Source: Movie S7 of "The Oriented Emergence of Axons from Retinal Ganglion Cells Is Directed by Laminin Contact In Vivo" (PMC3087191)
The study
The authors film RGCs in living zebrafish embryos and in culture, and test whether the extracellular matrix protein Laminin influences where the axon emerges.

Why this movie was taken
To follow centrosomes in RGCs in two host environments. Wild-type donor cells carrying ath5:GAP-RFP and Centrin-GFP were transplanted into unlabelled hosts, giving mosaic retinas. Left (A, "WT"): wild-type host. Right (B, "LamA1 MO"): host injected with lamα1 morpholino, which removes Laminin α1. Magenta: ath5:GAP-RFP, which labels RGCs and rises as they are born. Green: Centrin-GFP, expressed in all donor cells; it marks centrosomes (bright spots) over a diffuse cell signal. Arrowheads mark centrosomes. Lines and labels show the apical and basal sides of the retina. Time-lapse confocal stacks, shown as reconstructions; clock in hr:min:s:ms, about 30 min per frame on the right panel, to about 37 h. The left panel is blank by the last frame. Scale not given.

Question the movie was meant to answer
Where are the centrosomes in RGCs over time, and do they move, in each environment?

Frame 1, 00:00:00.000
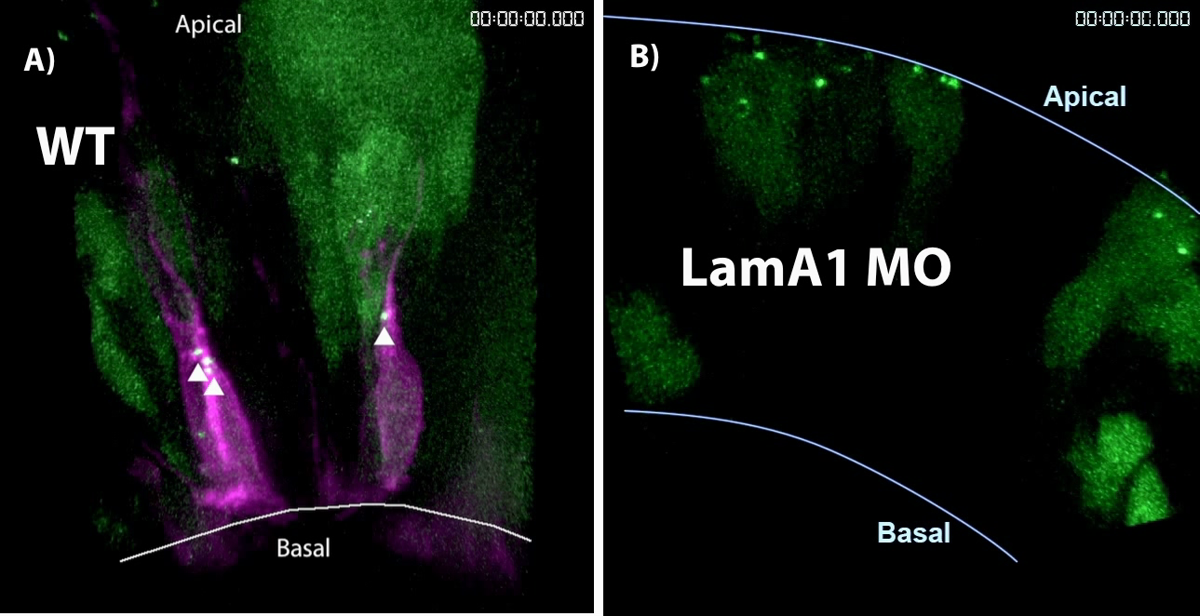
Retinal ganglion cells (RGCs) arise from neuroepithelial progenitors that span the retina, with their centrosomes held at the apical surface. From other work, a newborn RGC moves its soma basally, its centrosome stays with the tip of the retracting apical process, and its axon leaves from the opposite, basal side [PMC1636330]. In some cultured neurons the centrosome has been proposed to mark where the axon forms. Because the donor cells are wild type, this experiment asks how Laminin α1 loss in their surroundings affects centrosome position during polarisation.

The two panels begin at different stages. In the wild-type host, RGCs have already switched on ath5:GAP-RFP and settled their somata basally, with slender processes reaching apically. Their Centrin-GFP spots sit at the apical end of the soma, near the base of that process, and so face away from the basal membrane, where GAP-RFP is concentrated in the left-hand body. That body is probably two overlapping RGCs: a GAP-RFP-rich line runs along it like a shared boundary, and at least three spots, more than one centriole pair, lie at its apical end.

In the Laminin-depleted host, no donor cell shows GAP-RFP yet. Many centrosomes lie at or just beneath the apical surface, and one cell there tapers basally, so these are probably progenitors or RGCs too young to report. No axon can be identified confidently in either panel.

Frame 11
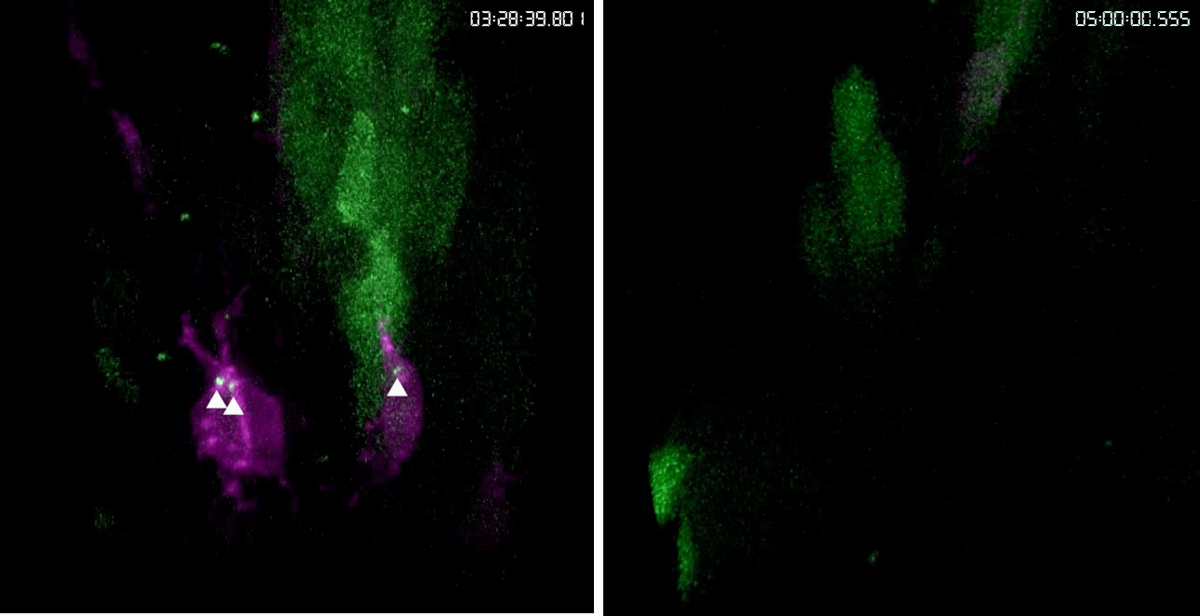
In the wild-type host, the RGCs appear to be making axons basally while their centrosomes stay on the opposite side of the soma. Within the first 50 minutes, thin GAP-RFP-positive processes run from the basal ends of the marked cells along the basal surface. They are probably young axons, though they are hard to follow by the current frame. The left-hand body, which shows two somata side by side at about 30 to 50 minutes, then loses its long apical processes, rounds up, and by 3.5 h has short branched protrusions on its apical side, possibly early dendrites. Its two marked centrosomes shift basally with the process base, briefly lie deeper in the soma near 2.8 h, but never reach the basal pole. Three separate spots, one of them elongated, are visible there at 2.5 to 3 h, which favours two centrosomes in two overlapping RGCs over one separated centriole pair. This argues against basal centrosome positioning being required for axon emergence here.

In the Laminin-depleted host, one cell is now faintly GAP-RFP-positive, so ath5 expression is probably starting. The apical surface has drifted out of view, so its centrosome cannot be assessed.

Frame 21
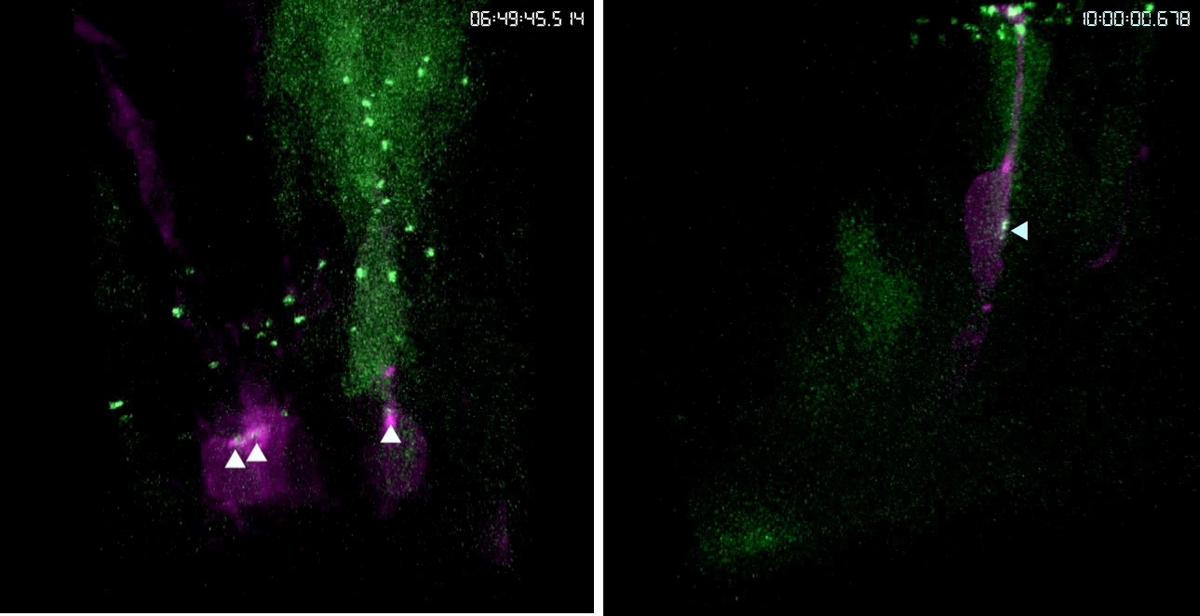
Without Laminin α1 in their surroundings, two donor cells stacked along the same apical-basal path now appear to be differentiating as RGCs, while a centrosome travels basally alongside the upper one. The faint cell from the last note shows stronger GAP-RFP and, by 10 h, a slender process still reaching the centrosome-rich apical surface. Basal to it, a faint GAP-RFP-positive swelling appears from 7.5 h. By 9.5 h it is nearly as large as a soma, contains diffuse Centrin-GFP and tapers toward the upper cell, so it is probably a second, younger RGC rather than a growth cone.

The marked Centrin-GFP spot first appears beside the apical part of the upper soma at 7.5 h, then lies around or just below mid-soma from 8.5 h, always along one edge. It could belong to either cell. In wild-type RGCs the centrosome rides the tip of the retracting apical process [PMC1636330], so it may be descending in such a process of the basal cell. Because the view drifts, movement of the somata cannot be measured.

In the wild-type host, the marked RGCs keep their centrosomes on the apical side, at the base of the apical processes. The left-hand RGCs repeatedly remodel short apical protrusions around their two centrosomes, consistent with dendrite exploration, so these shift only locally. Another GAP-RFP-positive cell extends basally, probably a younger RGC migrating inward.

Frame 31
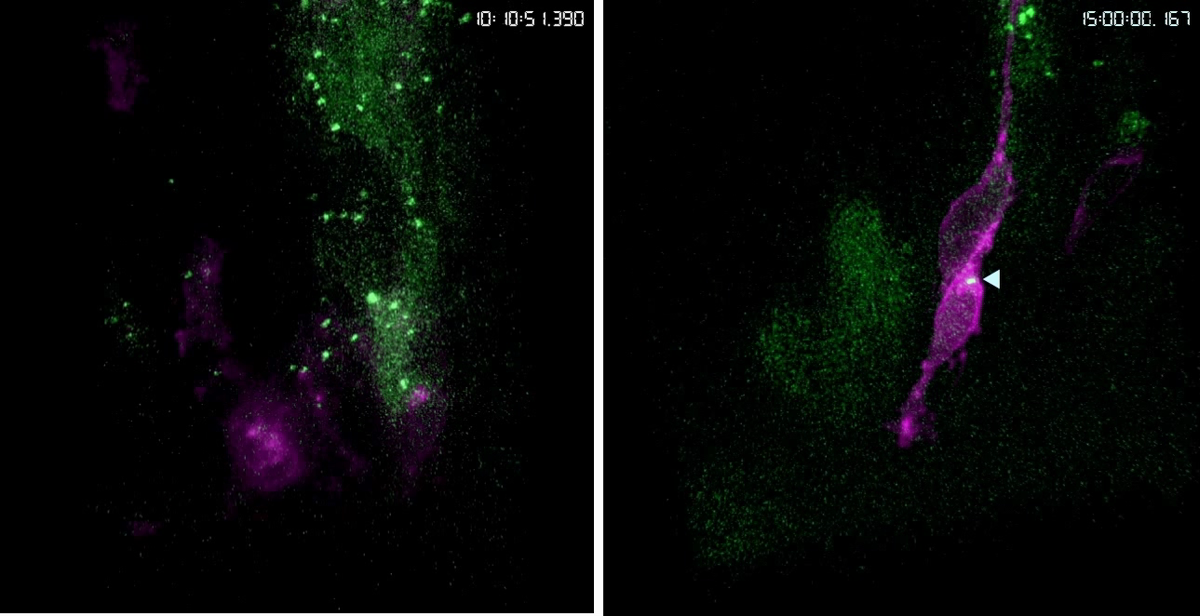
In the Laminin-depleted host, the marked centrosome descends the apical process of the basal RGC and comes to rest at the apical pole of its soma. At 11 h the two bodies lie far enough apart to show the Centrin-GFP pair on a thin GAP-RFP-positive process that rises from the basal soma past the edge of the upper one. So the swellings are most likely two cells and the centrosome belongs to the basal one. Between 10 and 14 h its distance from the apical surface grows by about 40%, and from about 12.5 h it sits in a GAP-RFP-rich zone where the somata meet. This resembles apical process retraction in wild-type RGCs, where the centrosome stays with the retracting tip [PMC1636330], so this part of its journey need not be a consequence of Laminin loss. The upper cell keeps a process ending among the apical centrosomes. By 15 h the basal RGC's basal process is thicker and ends in a bulb, a plausible growth cone, but still not a definite axon.

In the wild-type host, the marked centrosomes remain apical through 8.5 h; later dimming prevents tracking of the two in the left-hand RGCs. The inward-moving cell halts apical to these RGCs and becomes irregular and multipolar, so it may be an amacrine cell, also produced by the ath5 lineage, rather than the younger RGC I suggested.

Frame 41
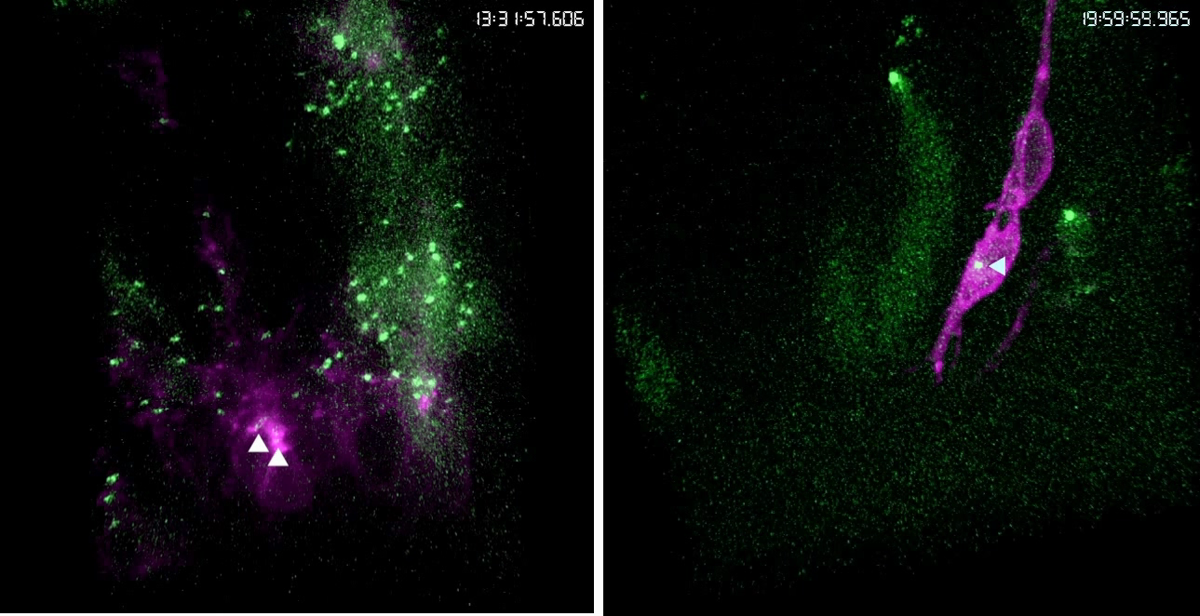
In the Laminin-depleted host, the basal RGC's centrosome leaves the apical pole and moves into its own soma, where wild-type RGCs would normally hold it apically. The two somata separate from 16.5 h until a narrow link remains. The Centrin-GFP spot is still at the apical pole of the basal soma at 16.5 h, is nearly halfway down by 17.5 h and about three quarters of the way down at 19 h, then is back near the middle at 20 h. It is therefore mobile rather than anchored, though soma rotation could contribute. In other work, fully retracted wild-type RGCs kept the centrosome apical or, in 2 of 20 cells, lateral [PMC1636330], so this penetration toward the base is the first clear departure here. The basal soma is filled with GAP-RFP, perhaps in Golgi and vesicles, while the upper one is outlined. Short protrusions repeatedly form around the link, and the basal tip forks like a growth cone but is thinner by 20 h, with no lasting axon evident. This suggests continued exploration without a stable basal cue.

In the wild-type host, the left-hand RGCs' centrosomes are visible again from about 12 h, still on the apical side of the soma. They lie at the base of a broadening apical arbor, probably dendritic, although recovering brightness exaggerates its growth.

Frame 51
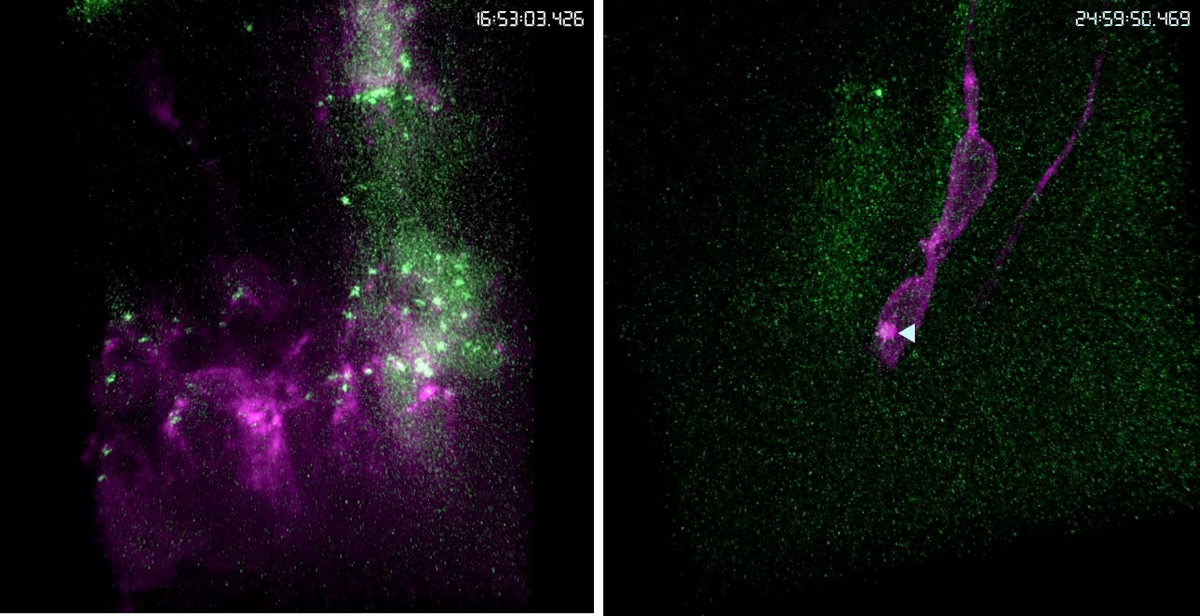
In the Laminin-depleted host, the RGC's centrosome reaches the basal side of its soma, yet no stable axon follows. The Centrin-GFP spot first returns toward the apical pole at 20.5 h, lies in the apical half at 21 h, then is at the base of the basal process by 21.5 h. This rapid crossing of much of the soma coincides with shortening of that process. The spot then stays near that pole through 25 h inside a GAP-RFP-rich patch, perhaps Golgi or endosomes. Meanwhile the forked process shortens to a stub, puts out brief protrusions around 23.5 to 24 h, and ends blunt. A basal centrosome therefore seems insufficient to stabilise an axon here, probably because the Laminin cue is missing.

As its GAP-RFP filling clears, the basal soma shows its own dim, nucleus-like interior and is joined to the apical one only by a thin thread, which supports two separate cells. The thread could be a remaining process of either cell.

In the wild-type host, the left-hand RGCs' centrosomes remain apical until about 15.2 h, after which they are no longer marked. The apical arbor spreads sideways, supporting dendrite growth, though brightening adds to it.

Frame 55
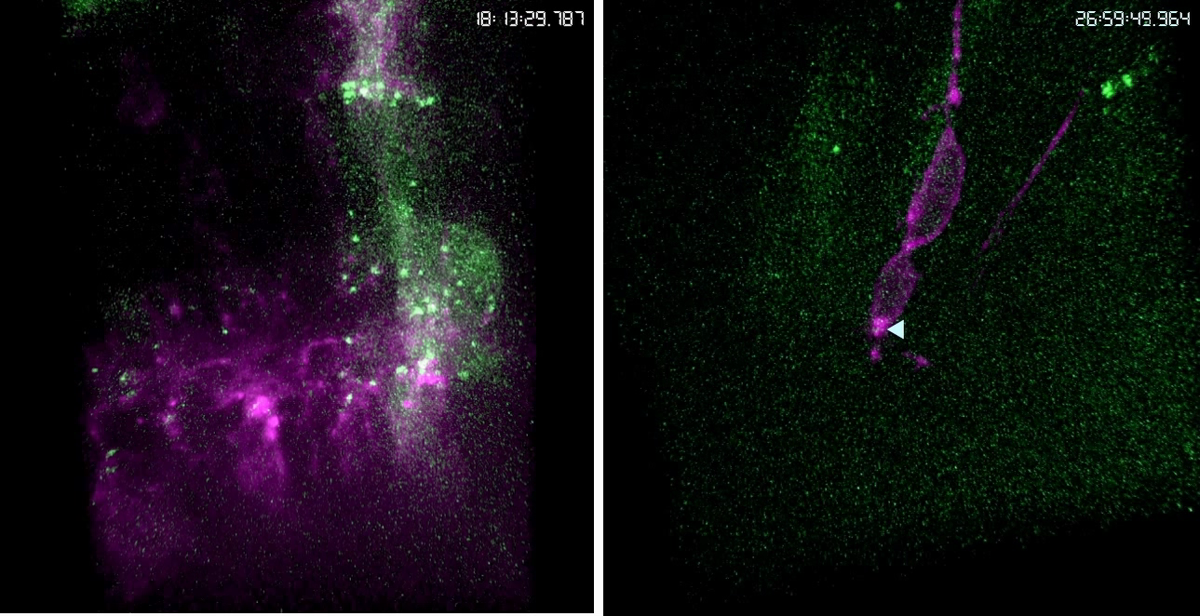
In the Laminin-depleted host, the RGC holds its centrosome at the basal pole and begins a new round of protrusion there. The marked position stays within the GAP-RFP-rich patch from 25 to 27 h, while that patch becomes more compact and the soma above it looks clear, as expected for a nucleus pushed apically. A short beaded process extends from this pole by 27 h, and a separate GAP-RFP-positive fragment, first faint and then distinct from 26.5 h, lies to one side. The fragment could be the tip of a process too thin to see, or shed membrane, so this is a possible axon start, not a proven one. It leaves open that a basal centrosome accompanies axon formation, softening my earlier suggestion that no stable axon follows.

In the wild-type host, the RGC's neurites flatten into a lateral GAP-RFP band apical to its soma, probably dendrites entering the forming inner plexiform layer. With no centrosomes marked, their ownership in this crowded region is unclear.

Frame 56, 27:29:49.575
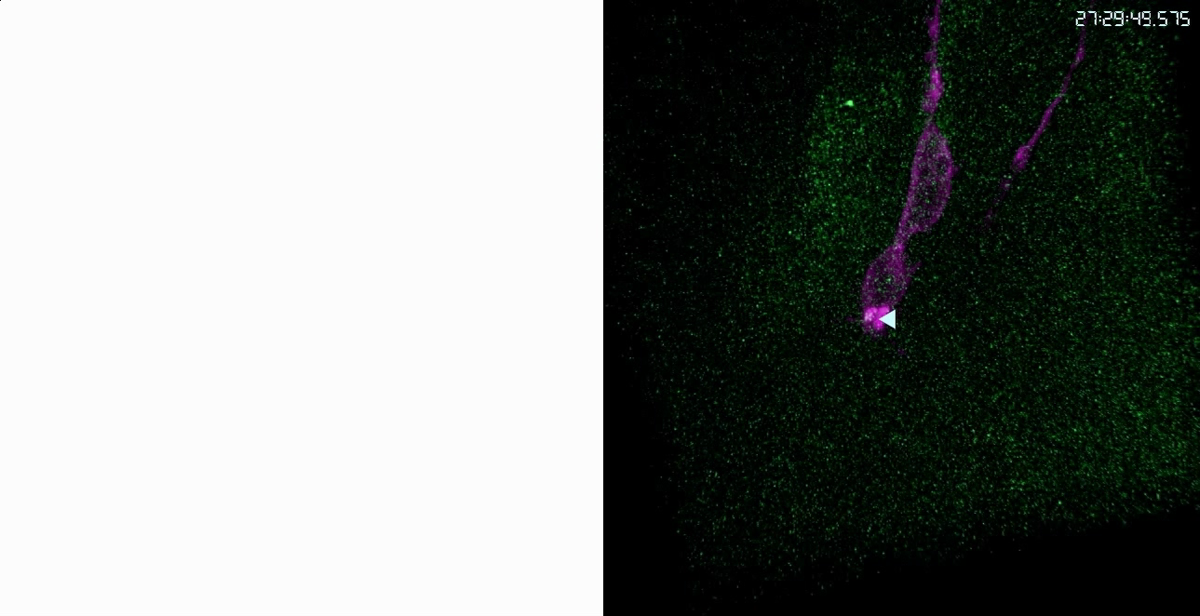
In the Laminin-depleted host, the RGC withdraws its new basal process within half an hour while its marked centrosome stays at the basal pole. The short beaded extension is gone, the pole is now a compact, GAP-RFP-rich knob, and only a faint trace remains where the separate fragment lay. This weakens my reading of a possible axon start. The process was more likely a transient protrusion, with its membrane pulled back into the pole, although a part too thin or too deep to see could persist. A basal centrosome is again not enough for lasting outgrowth, probably because the tip finds no Laminin to stabilise it.

The thin thread still joins the two RFP-positive somata, so the cells remain in contact. A neighbouring GAP-RFP-positive process now carries a swelling, perhaps a varicosity or membrane moving along it.

The wild-type recording has ended, so its RGCs provide no comparison from here on.

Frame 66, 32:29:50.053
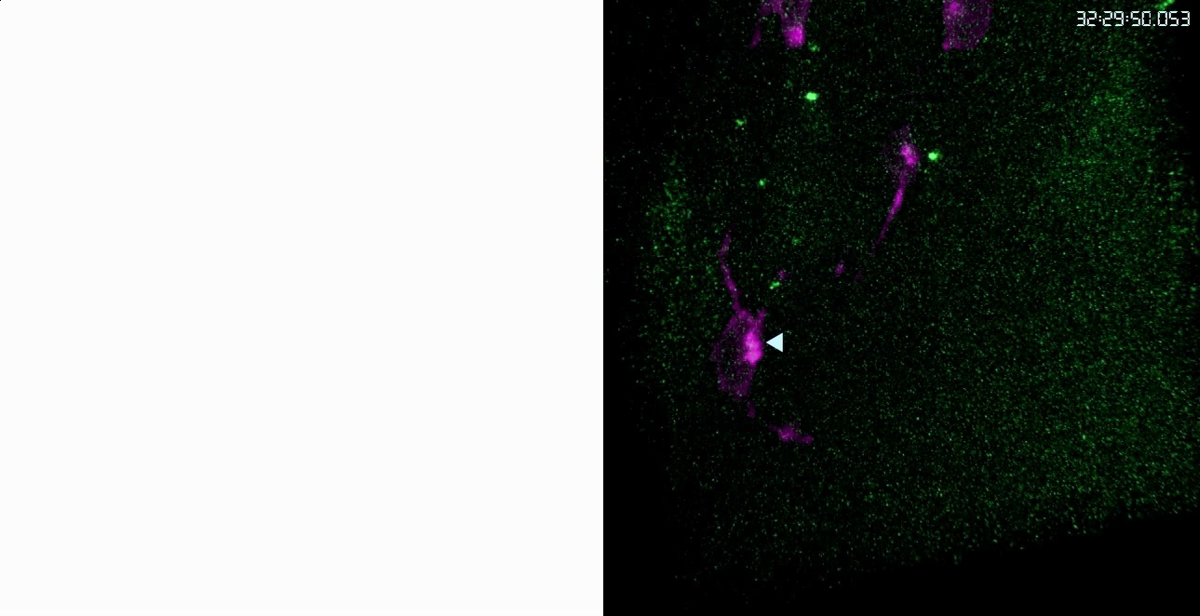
The RGC in the Laminin-depleted host moves its centrosome away from the basal pole while a basal process comes and goes, so outgrowth and centrosome position seem only loosely coupled. The marked position and its GAP-RFP-rich patch stay near the basal pole through 31 h, climb one flank from 31.5 h, and reach mid-soma or slightly above by 32.5 h. Soma rotation could contribute, and the patch hides the Centrin-GFP spot for most of this time.

Basally, a thin process appears at 29 h, while the centrosome is still at that pole, and is reduced to fragments from 30 to 31.5 h. From 32 h, with the centrosome already near mid-soma, broken GAP-RFP segments again run sideways beneath the cell, and by 32.5 h they end in a swollen tip, a plausible growth cone. Renewed outgrowth therefore does not seem to need a centrosome at its base. I was too quick to treat basal outgrowth as over: this may be a young axon, though its lasting identity is unproven.

The thread to the apical soma is gone by 28.5 h and the somata move apart. The RGC then sprouts several changing apical protrusions, one longer by 32.5 h, probably exploratory neurites or early dendrites.

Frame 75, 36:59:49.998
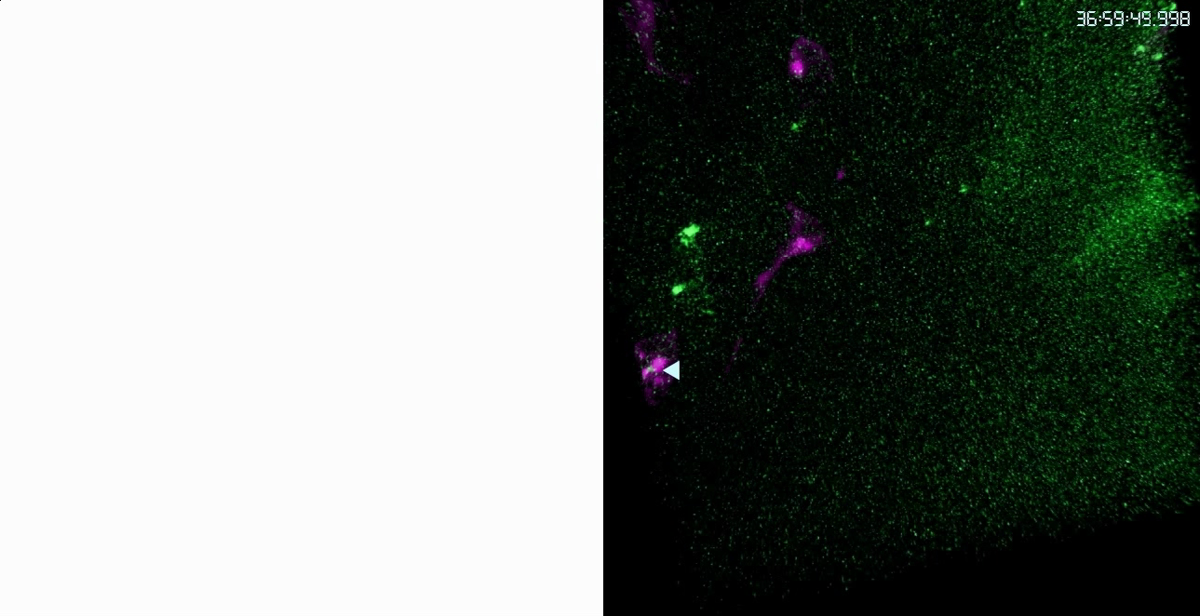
In the Laminin-depleted host, the RGC's centrosome completes a swing from the basal to the apical side, and the cell then loses its dominant process. At 33 h the Centrin-GFP spot is visible inside the GAP-RFP-rich patch, supporting the patch as a guide to centrosome position and probably as pericentrosomal Golgi or endosomes. By 34 h both sit at the base of a thickened apical process, with the clear, probably nuclear region basal to them. Apical processes existed before the centrosome arrived, so the centrosome may follow or reinforce outgrowth rather than initiate it.

The basal process is reduced to traces by 33 h, weakening my reading of a young axon. A tapered basal pole and isolated GAP-RFP fragments at 33.5 to 34 h suggest further brief probing, but nothing lasts. The apical process shrinks to short protrusions by 35 h, then the patch becomes lobed around a central centrosome. The cell lies near the edge of the imaged volume, so some neurites may be missed.

A GAP-RFP-positive neighbour likewise extends basally until 36 h, shortens sharply by 36.5 h, and has a thin process again at 37 h. Without Laminin α1, polarity seems to keep being revised, unlike the steadily apical centrosomes in the wild-type host.

